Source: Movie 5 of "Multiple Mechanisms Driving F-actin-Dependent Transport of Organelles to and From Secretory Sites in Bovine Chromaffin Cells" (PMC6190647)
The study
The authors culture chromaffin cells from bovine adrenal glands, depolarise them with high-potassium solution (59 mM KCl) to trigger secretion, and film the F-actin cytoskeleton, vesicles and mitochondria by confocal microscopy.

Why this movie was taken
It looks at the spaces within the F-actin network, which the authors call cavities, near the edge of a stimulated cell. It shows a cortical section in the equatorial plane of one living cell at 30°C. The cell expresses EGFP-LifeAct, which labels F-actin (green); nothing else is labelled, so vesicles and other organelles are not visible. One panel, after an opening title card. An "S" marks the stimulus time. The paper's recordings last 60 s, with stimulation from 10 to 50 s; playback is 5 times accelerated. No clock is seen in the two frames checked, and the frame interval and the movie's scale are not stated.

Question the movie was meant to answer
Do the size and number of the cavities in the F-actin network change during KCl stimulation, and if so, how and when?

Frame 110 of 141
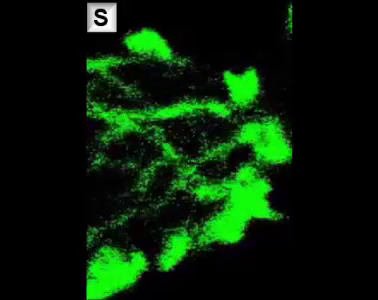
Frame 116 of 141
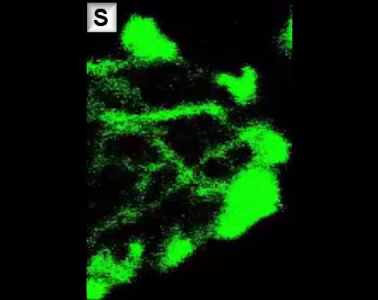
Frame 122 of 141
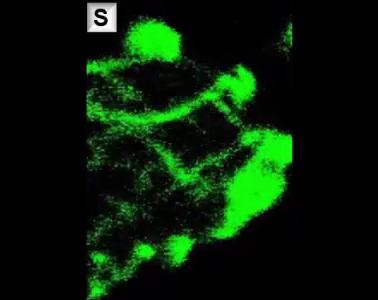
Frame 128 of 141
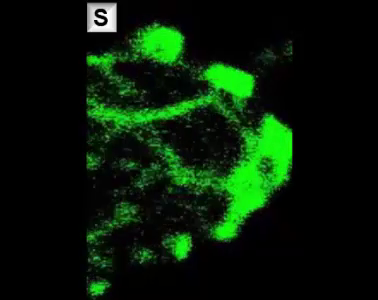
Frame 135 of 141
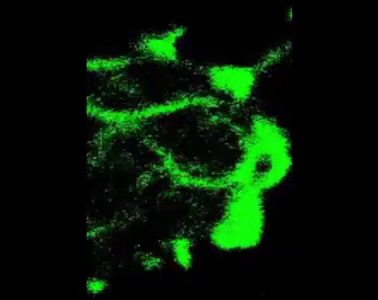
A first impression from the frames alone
A persistent F-actin-poor hole forms where an outward-facing cleft between two lobes had closed. Seen: at 106-110 a dark notch separates the two lobes on the cell's outer side. The lobes join by 116-122, a faint spot appears on the seam at 122-125, and a sharply bounded hole follows at 128-137, becoming slit-like at 141. Inference: because an outside cleft lay at this position first, the hole may be trapped extracellular space, as when ruffles close into a macropinosome-like compartment or a membrane infolding. Established: stimulated chromaffin cells retrieve membrane after secretion, sometimes in bulk. An unfilled seam, local disassembly, or actin around an organelle fit equally well without a membrane label.

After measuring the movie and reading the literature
Hole in cell's actin rim follows sealed notch
In one stimulated adrenal cell, one notch in the outer edge of the actin rim was bridged over and the dark spot left behind deepened into a lasting hole; a second notch filled in and left none. What the hole contains cannot be told with only actin labelled.

When chromaffin cells are stimulated, their actin rim bulges and retracts. In this cell two thick lobes of the rim approach each other around a notch open to the outside. The first reader suggested that the notch closes and that the later hole may be captured outside space. What the hole contains cannot be tested here: only actin is labelled, in one plane.

The sequence is real, once. Frames run in order. The notch is open to frame 119. Over 119-123 an actin bridge grows across its outer part: grey level at x=277 rises from 35 to 183 while the spot behind stays dimmer. In these frames the easiest path from the spot leads outside, not to the inner cavity, from which near-saturated actin already separates it. The same minimum can be followed to the sharp hole of 128-141.

Capture does not follow from that. The spot is faint at closure (113-141) and only seconds later darkens to about 38 and spreads from 28 px to 381 px, settling near 250. A simply trapped pocket should be clearest at first; this looks more like later actin loss, an object displacing actin, or an infolding still open out of plane. The outer wall also thins again at 127-133. Notch and hole are separable: of 2 notches seen to close, the second left no hole, and a fainter hole at 106-111 had no notch. By the printed bar the hole is about 0.2 um across, near the optical limit, and the display is clipped.

Across four other movies, none shows a notch turning into a hole. Movie 6 has a larger ring and Movie 7 two small holes, beside NPY vesicles and without an outer notch; the Movie 6 ring fills in with time, so it is only a partial parallel. Movies 2 and 4 are too coarse to count strongly.

The paper outlines this hole as a cavity in Figure 5A and mentions infrequent new cavities and rings, not the notch; Figures 4 and 9 add nothing on it. By eye, Figure 5A's panels are out of order against the movie: in print the hole is gone by '50 s', in the movie it outlasts the stimulus. Nearest outside work shows actin-assisted closure of infoldings in these cells with membrane and fluid labels.

Verdict: solid observation, n=1. Ordinary cavity remodelling is favoured (about 60%); outside space, sealed or connected, is possible (about 22%). An outside dye and membrane label in fast z-stacks would decide.

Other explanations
1. Trapped or infolded outside space (first reader's idea), about 22%. For: continuity with the notch, bridging from the outer side, about 20 s persistence. Against: late growth, 1 of 2 notches only, very small size by the printed bar, thinned outer wall at 127-133. The deciding test (outside dye and membrane label) cannot be run on this file. A still-open infolding out of plane is at least as likely as a sealed compartment.
2. Focus or z drift, or a gap between lobes in another plane, about 12%. For: single plane, clipped display, large outline changes, mean green falls from about 37 to 25. Against: a smoothly tracked, sharp hole over about 20 frames. Not excluded without z-stacks.
3. Noise, compression or spliced frames, about 3%: against persistence and frame order.
4. Pinched off from the inner cavity, about 3%: that barrier is already 218 or more at frame 120.

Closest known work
Nearest: PMC6190647 (source, opened): same cell, same hole outlined as a cavity; new cavities attributed to F-actin retraction. Left as new: only that this one hole sits where an outer notch was bridged.
PMC9237132 (opened, passages): bovine chromaffin cells with membrane and bath dye under STED; actin and dynamin drive flat-to-Lambda-to-Omega-to-vesicle budding, actin involved up to about 1000 nm. Same: stimulated, actin-associated closure of a surface infolding. Differs: membrane seen directly, inward pulling rather than two lobes meeting.
PMC5013665 (opened, passages): actin and fusion-generated Omega profiles in chromaffin cells; actin rings around NPY vesicles not consistently seen. Differs: dye-filled fusion profiles, no lobe notch.
PMC3388092 (not opened, abstract only): F-actin coats on fusing granules in acinar cells.
PMC7616836 (not opened, abstract only): macropinocytic cup closure, Dictyostelium.

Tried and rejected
Spliced or shuffled frames (rejected). Origin from the inner cavity (rejected). A first barrier test limited at x=281 cut off part of the notch; redone at x=290. An automatic notch counter failed to find even the known notch, so its empty result counts for nothing; notches were counted by eye instead. Positive cases for the hole detector: it found the Movie 6 ring in sampled frames 109-127 (area 563 falling to 34 px, minimum 48 rising to 138) and two Movie 7 holes in 115-121; that ring shrank and filled, unlike the Movie 5 hole, so it is not a match in time course. Movies 2 and 4 were checked by eye only.

